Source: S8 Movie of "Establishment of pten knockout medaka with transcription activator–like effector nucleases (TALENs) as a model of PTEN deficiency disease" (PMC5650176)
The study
The authors use TALENs to mutate the two medaka pten genes, ptena and ptenb. PTEN antagonises PI3K-AKT signalling. They examine embryos lacking both genes (double knockout, dko) and test what inhibitors of the pathway do to them.

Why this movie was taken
It belongs to the drug tests. It shows one living dko medaka embryo (Oryzias latipes) treated with 2 µM TPCK, described as an inhibitor of S6K1, for 90 h beginning at 56 h post fertilization. Before treatment, eggs were rubbed with waterproof sandpaper for partial dechorionation. Single panel, apparently transmitted light, with no fluorescent marker mentioned; colours appear to be those of the embryo itself. The paper's moving images were captured on a Keyence BZ-9000 microscope. No clock or scale bar is visible in the first and last frames; exact age at filming, frame interval and scale are not given for this movie.

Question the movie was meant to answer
In this TPCK-treated dko embryo, what is the state of the heart, blood and blood vessels, including the Cuvierian duct (a vessel on the yolk sac)?

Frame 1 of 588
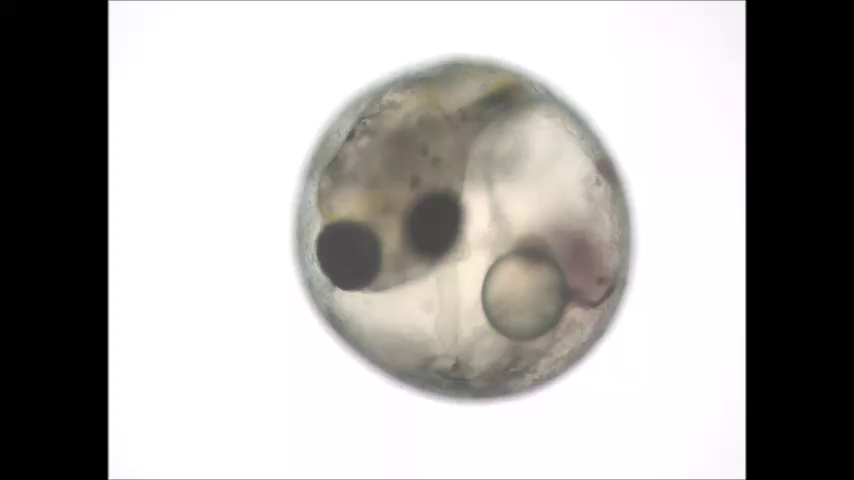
This is a medaka embryo inside its chorion, with a head bearing two densely pigmented eyes, a yolk sac and a large spherical oil droplet. Normally the heart loops into chambers beneath the head and pumps blood through the body. The blood returns across the yolk through veins that include the paired Cuvierian ducts, so red cells keep circulating instead of collecting. Pten removes the PIP3 signal made by PI3K; without ptena and ptenb, AKT and downstream targets such as S6K1 should be overactive. The TPCK treatment asks whether blocking S6K1 rescues the circulation, although TPCK also alkylates proteases and other proteins, so it is not a clean test.

The embryo has built eyes and pigment cells, but its circulation looks abnormal. A wide, clear space lies in front of and beside the head, suggesting fluid build-up around the heart. A pale, straight strand crosses it from beneath the head and is probably an unlooped, stretched heart tube, with no obvious red cells inside. Haemoglobin-bearing blood has formed, because a reddish mass lies on the yolk beside the oil droplet, probably pooled there. I cannot identify a Cuvierian duct with confidence. One frame cannot show heartbeat or flow; the coming frames must test both.

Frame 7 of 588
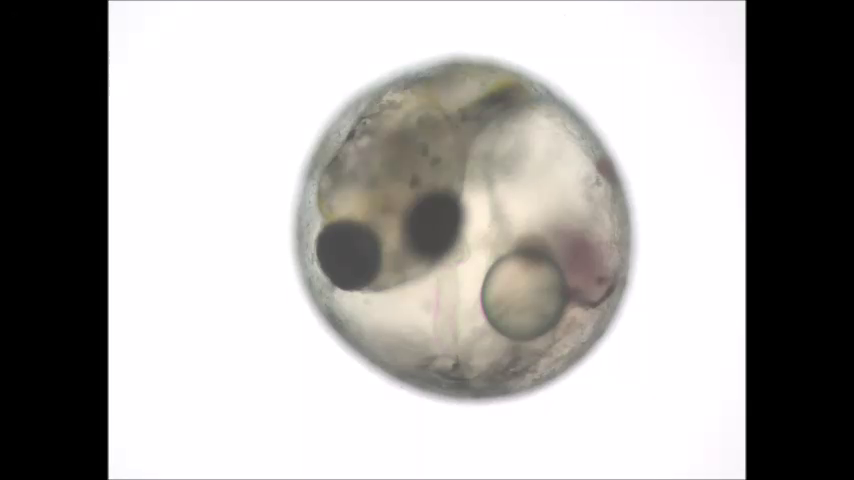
The heart tube is probably already beating. When the picture first refreshes, at frame 6, the tube's wall facing away from the oil droplet shifts outward in one colour exposure but not in the others, leaving a colour fringe along the pale tube. The head and eyes show no such fringe, so the camera evidently exposes the colours one after another and the wall moved while a single picture was being made. The first picture is coarse, so the size of the change is uncertain, and passive swaying could also move the wall.

The fringe lies on the wall rather than inside the tube, so it is motion and not red cells entering. The droplet's rim facing the tube has a weaker fringe, probably because the moving tube nudges it.

The reddish mass beside the droplet keeps its shape and position, which is compatible with pooled, stagnant blood, although the interval is probably too short to rule out slow flow. Any beat here moves no visible blood.

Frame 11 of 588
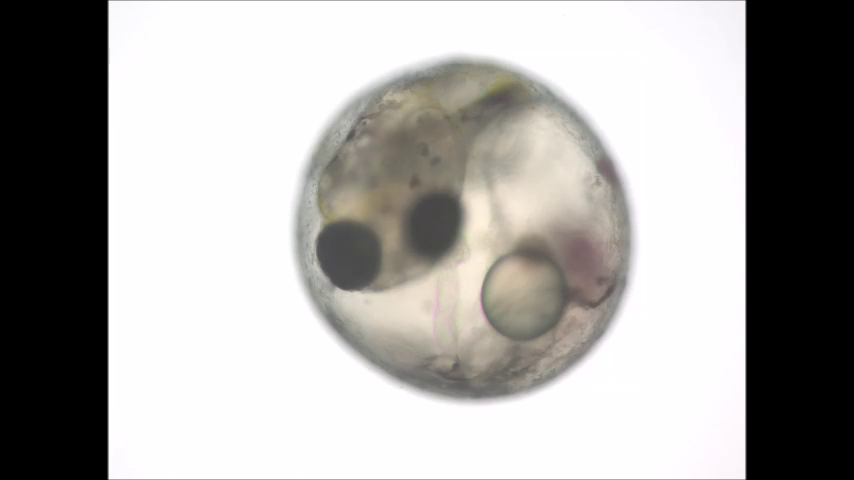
The embryo gives no new information on heartbeat or flow here, because frames 7 to 11 repeat one picture and only sharpen it. The presumed heart tube's edges become clearer for that reason, not because the wall shifts.

The picture still shows the wall facing away from the oil droplet displaced between colour exposures, while the head and eyes are not. That keeps alive the reading that the heart wall was moving quickly when the picture was taken, and makes the stillness meaningless as evidence of arrest. Medaka hearts at a comparable pre-hatching stage beat nearly twice a second at 26 °C (PMC3936829), so a beat could easily fall between pictures.

The red cells beside the droplet and the smaller patch at the far edge of the yolk stay in place, with no stream linking them to the tube. That fits blood that has formed but is pooled outside an effective circuit.

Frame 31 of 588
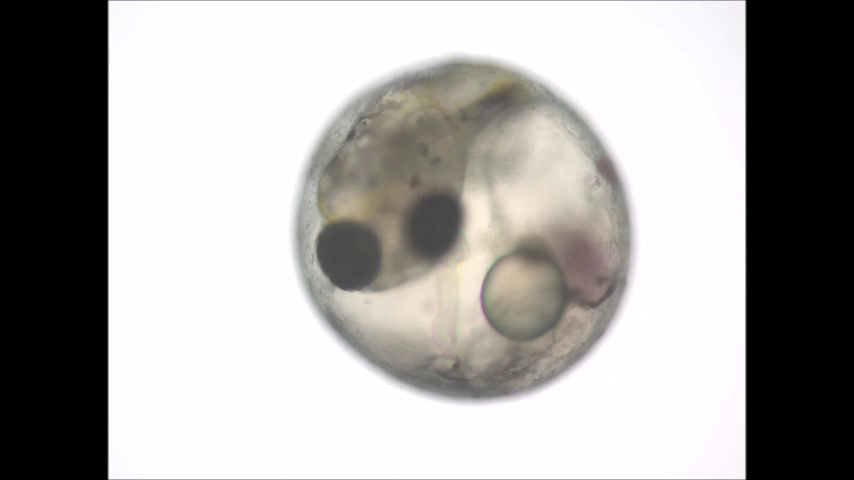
The heart tube changes shape again, which supports a beating heart. Around frame 30 the wall facing away from the oil droplet draws inward along the part nearer the head, while the yolk end stays full, so the fullness now lies just above the yolk margin. The head and eyes stay put, so the embryo has not drifted. Cardiomyocyte shortening in the head-side segment is the likeliest cause, because passive swaying would carry the whole tube the same way.

Only about three new pictures cover this interval, and in each the wall is still displaced between colour exposures. The wall is therefore moving faster than the pictures are taken, and the apparent pace of the shape change is not the pace of the beat.

No red cells appear in the tube, and the pooled blood beside the droplet and at the yolk's edge keeps its place. If this is a beat, it moves no visible blood, which suggests a tube that is poorly filled or poorly connected to the yolk veins.

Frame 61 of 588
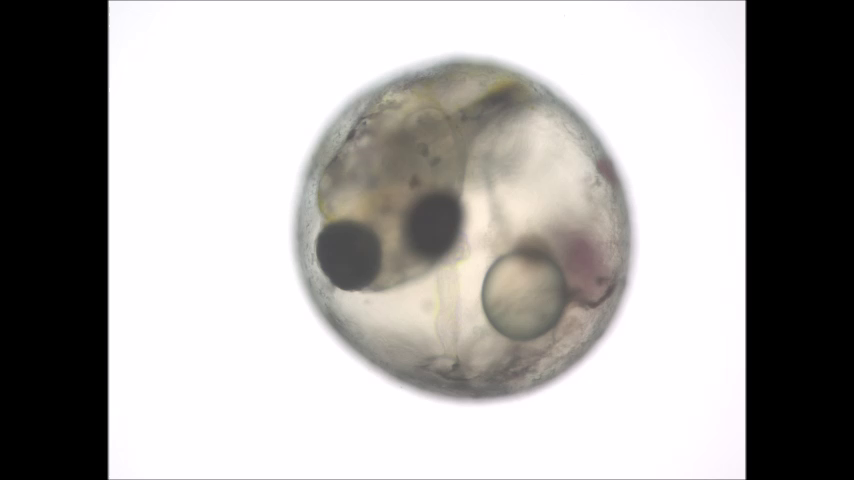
The heart tube is probably beating, because its wall positions keep changing from picture to picture and differ between the colour exposures of each one. At about frame 46 the head-side wall facing away from the oil droplet is displaced outward in a second colour exposure. By about frame 54 the bulge near the yolk margin has gone from the first exposure, so the tube seems fuller midway and tapered below. The head and eyes remain fixed.

The outward wall position has thus passed from one exposure to the next instead of ending, which is what repeated, quick beats caught by a slower camera would give. In normal fish hearts, contraction runs from the venous end on the yolk side to the outflow under the head. The order in which segments swell across these sparse pictures cannot test that.

No red cells appear in the tube, and both blood pools stay put. Contractility survives, but there is still no sign that TPCK has restored effective circulation.

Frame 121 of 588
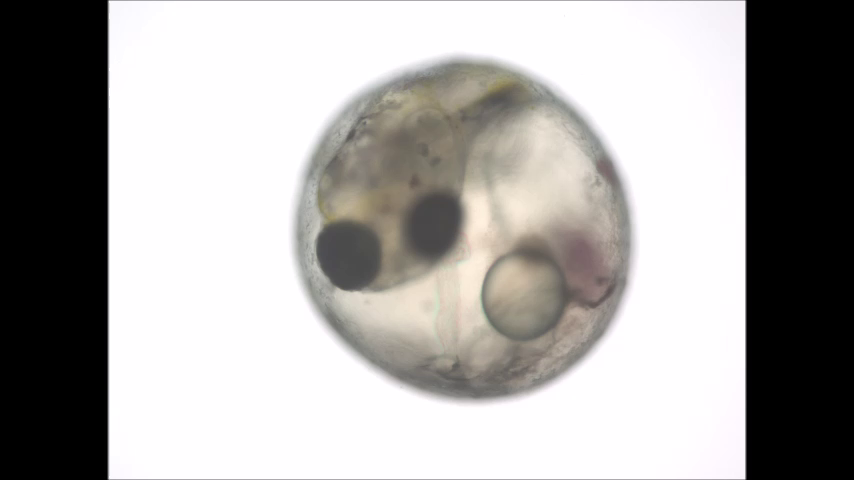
The heart tube goes on moving through this interval, although its overall outline looks steady. In every new picture the wall facing away from the oil droplet lies farther out in one colour exposure than in the others. That outward position leaves the second exposure near frame 95 and appears in the third by about frame 111. The eye's edge shows no such offset, so the heart wall is what moves. A resting heart would give matching exposures, so this is not a pause.

The droplet's rim facing the tube carries a weaker, similarly changing fringe, probably because the beating tube nudges it. The fringe is not blood, since it lies along moving edges.

Both blood pools stay in place and no red cells reach the tube. The embryo has a moving heart but still no effective circulation, and no Cuvierian duct can be identified by flow.

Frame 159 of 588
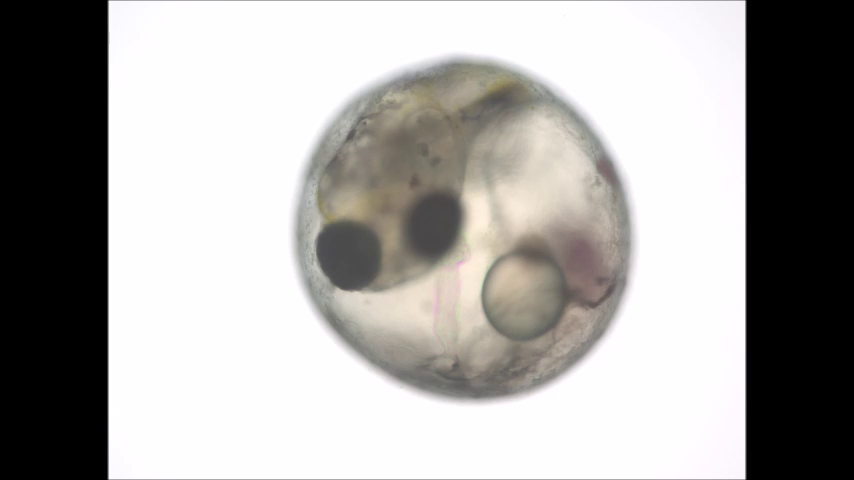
The heart tube repeats its earlier movement. Around frame 151 the wall facing away from the oil droplet swings outward along the head-side part in the same colour exposure that showed it at frame 6, and the yolk end is also displaced outward there. Having passed through all three exposures in turn, the outward position has returned to the first. This recurrence makes a rhythmic beat much likelier than passive swaying.

It also explains the apparent slowness. A heart that beats quickly but almost in step with the camera is caught slightly later or earlier in its cycle each time, so it seems to drift through one beat over about 145 frames. The real beat must be much faster, because the wall moves within the making of a single picture.

The tube remains straight across the fluid-filled space, with no visible looping into chambers. Both blood pools remain in place, with no red-cell stream toward the heart, so there is no rescue of visible circulation so far.

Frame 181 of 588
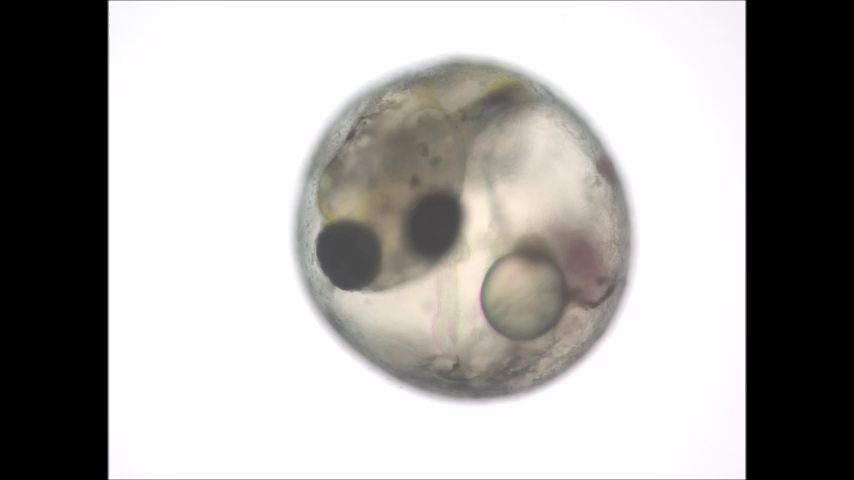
The heart tube again reaches the shape seen around frame 31, which supports a repeated beat. At about frame 176 the wall facing away from the oil droplet draws inward on its head side while the yolk end bulges and its attachment looks rounder. The head and eyes stay put. The recurrence comes about 146 frames after the first, in the same colour exposure and following the same outward swing, so the heart's rhythm is regular against the camera's.

Cardiomyocytes probably shorten in the head-side segment while the venous end is full. Which segment leads cannot be read, because a beat sampled almost once per picture can seem to run forward or backward.

No red cells enter the tube, and both blood pools stay in place. A regular heartbeat therefore persists without visible circulation, probably because the stretched heart is poorly filled or poorly connected to the yolk veins.

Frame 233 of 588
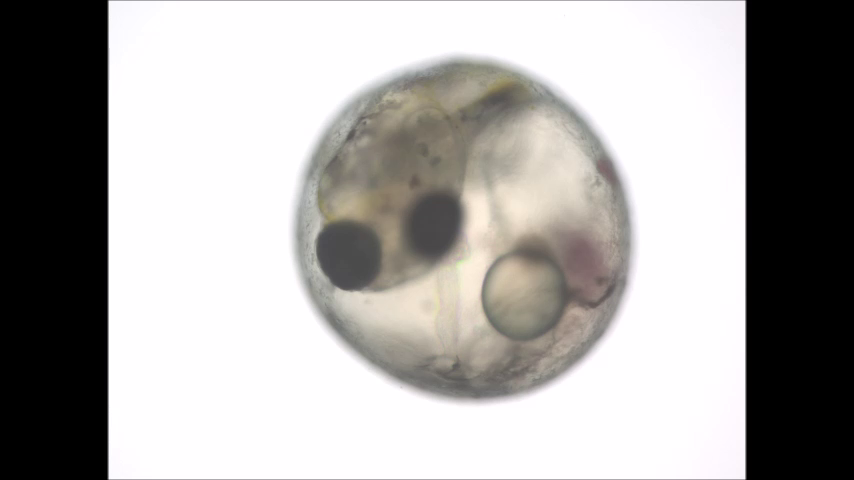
The heart tube moves through the rest of its sampled beat. By about frame 200 the head-side wall facing away from the oil droplet has returned from its outward position in the first colour exposure, and by about frame 224 the yolk end has too, so the attachment at the yolk margin looks flatter and the tube slimmer above it. Meanwhile, from about frame 216, the head-side wall stands outward in the second exposure. The same succession appeared between frames 31 and 61, while the head and eyes stay put.

This repeat fits a steady heartbeat. The seeming long hold comes from sampling and does not show slow cardiomyocytes. The colour fringe on the wall records its movement while each picture is made.

Both blood pools keep their shape and no red cells enter the tube. The beat still does not mobilise visible blood, and no Cuvierian duct is revealed by flow.

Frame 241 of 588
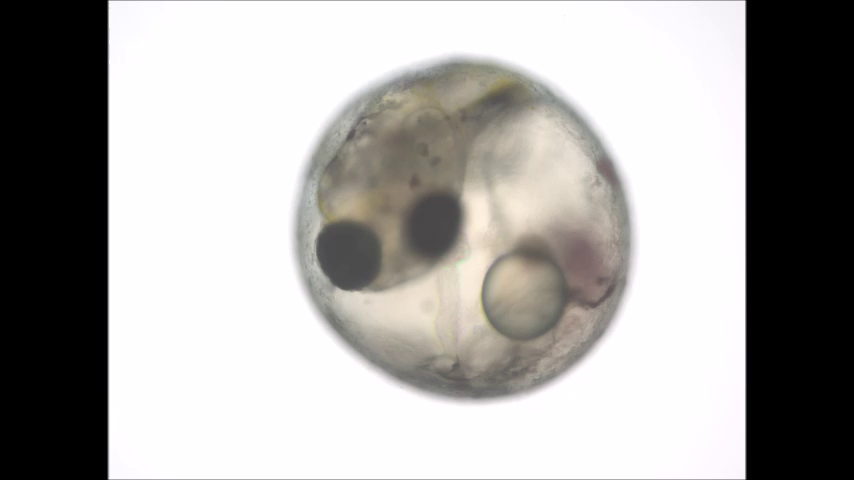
The heart tube has changed shape in the one new picture this short interval contains. At about frame 240 the head-side wall facing away from the oil droplet draws inward in the second colour exposure while the yolk end moves outward, so the fullness shifts toward the yolk. The same pairing of a narrower head-side segment and a fuller yolk end appeared in the first exposure around frames 31 and 176. The head and eyes stay put, so the movement belongs to the heart.

Seeing one beat phase reappear in another exposure supports repeated cardiomyocyte contraction with a steady rhythm. It does not show a sudden return after a lull. Whether fluid is pushed forward or backward cannot be read from such sparse sampling.

No red cells enter the tube and both blood pools stay in place, so these contractions still drive no visible circulation.

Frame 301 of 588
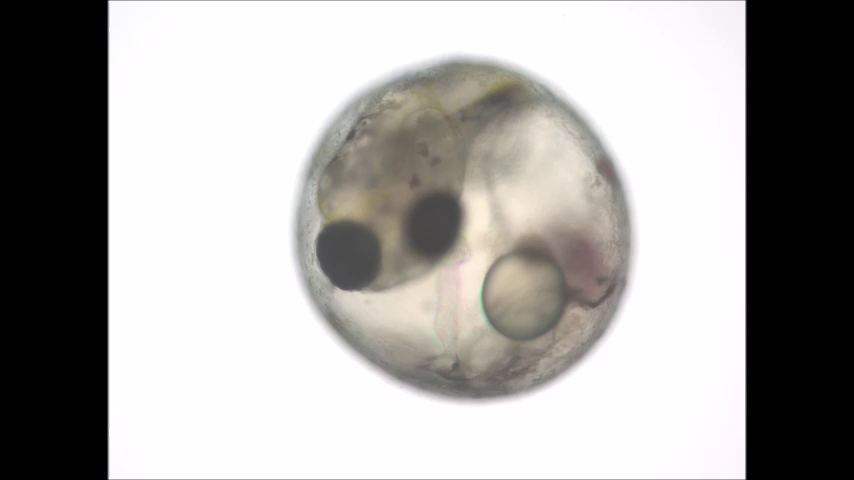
The heart tube keeps beating, with the outward wall position again passing to the third colour exposure. The wall facing away from the oil droplet stands outward on its head side in that exposure from about frame 257. By about frame 281 the displacement has moved toward the yolk, and the tube's attachment at the yolk margin looks paler and rounder. The head and eyes stay put. The same succession ran from about frame 111 to 143, so the rhythm holds.

The tube's two ends change in sequence, which fits contraction along the tube better than swaying. The true direction of that sequence cannot be told when the camera takes about one picture per beat.

The tube remains straight and stretched, without visible red cells, and both blood pools stay in place. Contractility persists, but effective circulation is not apparent and no Cuvierian duct is revealed by flow.

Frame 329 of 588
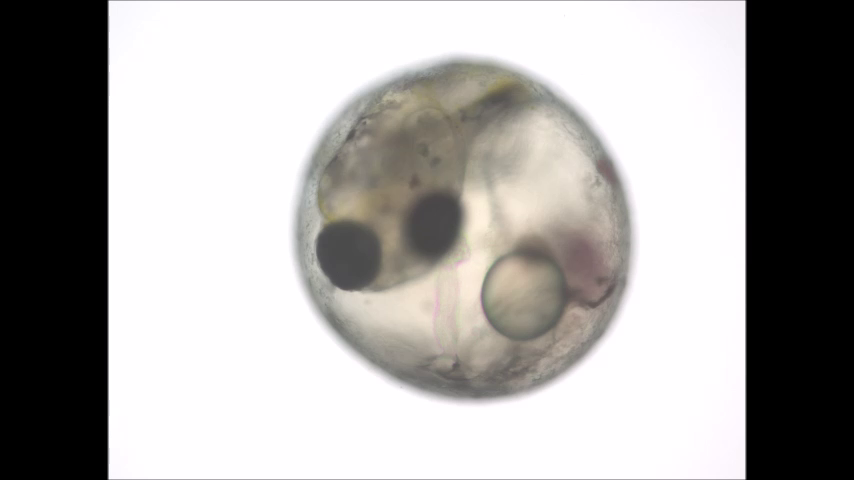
The heart tube swings outward again on its head side, in the repeated movement seen at frames 6 and 151. At about frame 321 the wall facing away from the oil droplet moves outward in the first colour exposure, with the yolk end displaced as well. The pale edge of the attachment at the yolk margin fades at the same time. The head and eyes stay put.

This third appearance comes about 170 frames after the second, so the heart stays nearly in step with the camera, and its beat must be fairly steady to do so.

The head-side segment is probably filling or relaxed at this point, but flow inside the clear tube cannot be seen. Both pools keep their place and no red cells enter the tube, so contractility still comes without visible circulation.

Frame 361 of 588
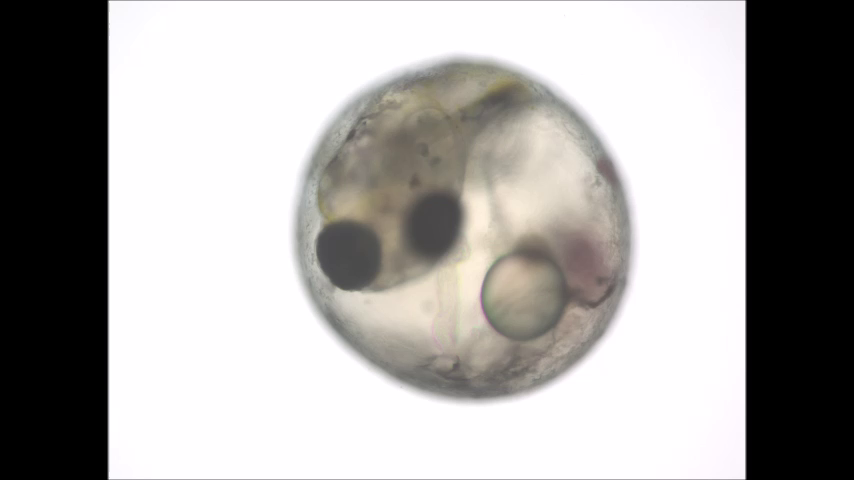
The heart tube again takes up its narrower head-side, fuller yolk-end shape. At about frame 346, midway through the interval, the wall facing away from the oil droplet draws inward along its upper part, leaving a bulge just above the yolk margin. The head and eyes stay put. The same shape followed the outward swing at about frames 30 and 176, so its return supports a repeated beat over passive swaying.

Cardiomyocytes in the head-side segment are probably shortening while the venous end is full. The shape seems to hold only because the next pictures catch almost the same moment of later beats. Whether the tube's contents slosh backward cannot be judged, because neither flow nor the order of contraction is resolved.

The tube remains straight and contains no visible red cells. Both blood pools keep their place, so contractility persists without visible circulation in this TPCK-treated embryo.

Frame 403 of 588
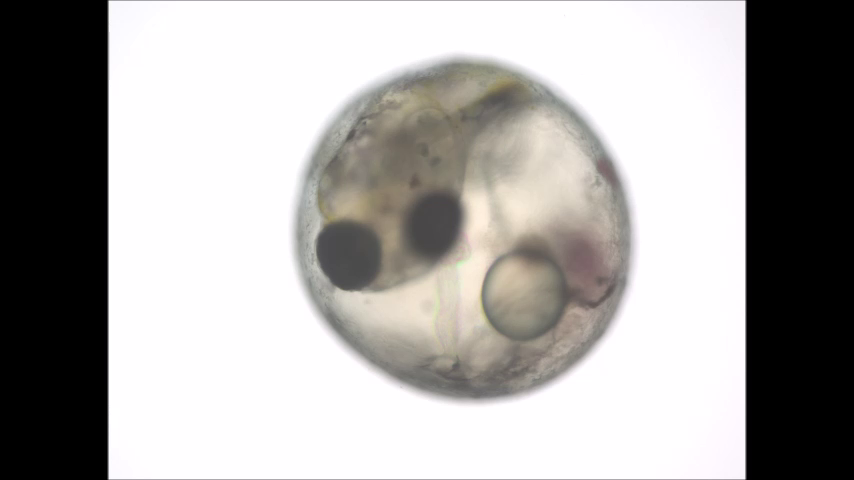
The heart tube passes into the other half of its sampled beat. At about frame 370 the bulge above the yolk margin gives way to a taper in the first colour exposure, as it did around frame 54. In the second exposure the wall facing away from the oil droplet is displaced outward at the same time, first on the head side and by about frame 386 at the yolk end too. The head and eyes stay put.

So the new outline is not a resting state, because the wall is still moving while each picture is made. Cardiomyocytes at the two ends evidently shorten at different times, which fits contraction travelling along the tube. Its direction is undetermined, and net flow is unknown because the fluid is clear.

Both blood pools stay in place and no red cells enter the straight, stretched tube, so its movement still drives no visible circulation, and no Cuvierian duct is revealed by flow.

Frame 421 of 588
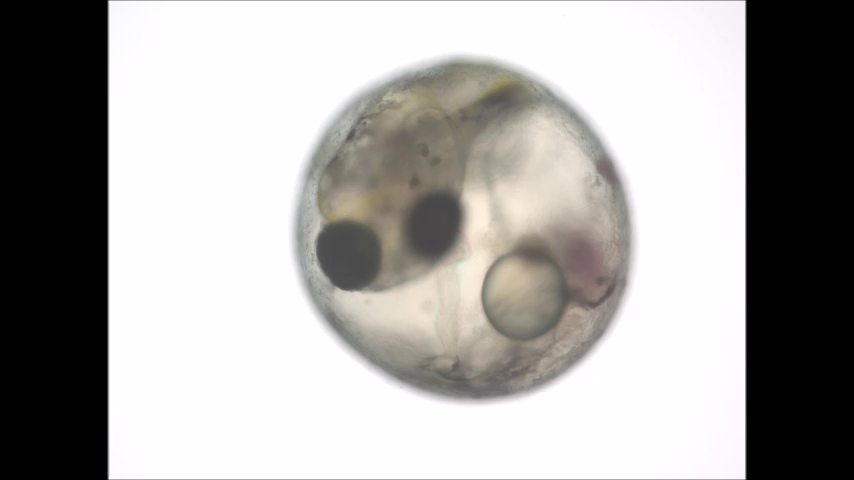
The heart tube is still beating, although its overall outline hardly changes. At about frame 410 the wall facing away from the oil droplet returns from its outward position in the second colour exposure, at both the head side and the yolk end. This is the same step as around frames 95 and 265. The exposures still do not match along the wall, while the head and eyes show no offset, so the cardiomyocytes are not at rest.

The fading fringe on the walls and on the oil droplet's near rim is part of this movement, because the rim facing the tube shifts with it.

Both blood pools keep their shape and position, no red cells enter the tube, and no stream crosses the yolk to reveal a Cuvierian duct. The embryo therefore still shows no visible circulation.

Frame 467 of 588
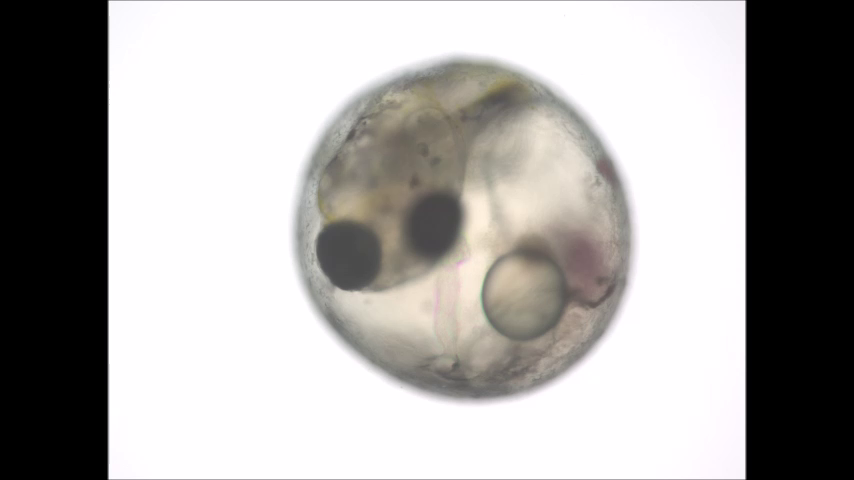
The heart tube makes a clear movement at the end of this interval. Before it, from about frame 427, the wall facing away from the oil droplet stands outward in the third colour exposure, and the attachment at the yolk margin becomes paler and rounder around frame 443. Then at about frame 467 the head-side wall swings outward in the first exposure, as at frames 6, 151 and 321. The head and eyes stay put.

This fourth return comes about 146 frames after the third. A heart that skipped or delayed beats would lose this steady relation to the camera, so the rhythm is probably regular. The head-side and yolk-side segments still reach their outward positions in different pictures, which fits contraction running along the tube.

Both blood pools keep their shape, no red cells enter the straight tube, and no flow reveals a Cuvierian duct. A regular beat therefore still comes without visible circulation.

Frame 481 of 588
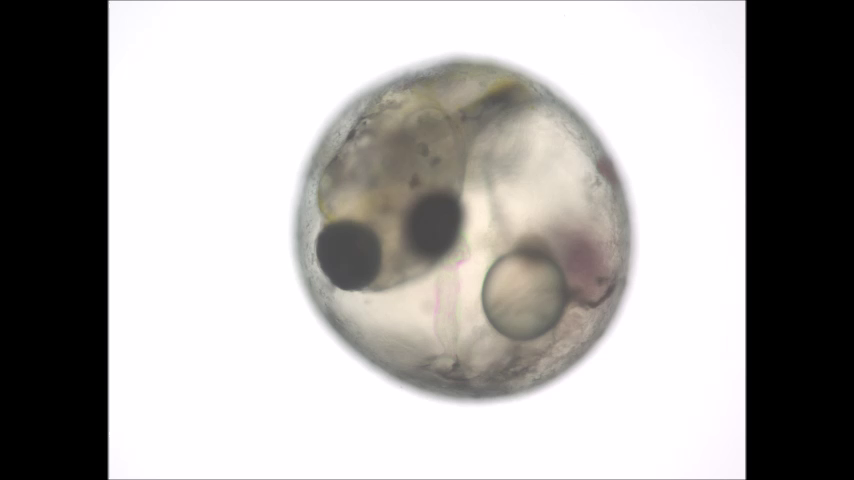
The heart tube stays close to the phase it reached at frame 467. In the first colour exposure the head-side wall facing away from the oil droplet remains swung outward, and the yolk end moves out only slightly by about frame 475. The attachment at the yolk margin still looks pale and rounded.

This short interval contains only about two new pictures, so the near-constant shape means that successive beats were caught at almost the same moment. It does not show slow or poorly coordinated cardiomyocytes. The wall is still displaced between exposures, which means it is moving as each picture is made.

Both blood pools stay in place, no red cells enter the tube, and no stream reveals a Cuvierian duct.

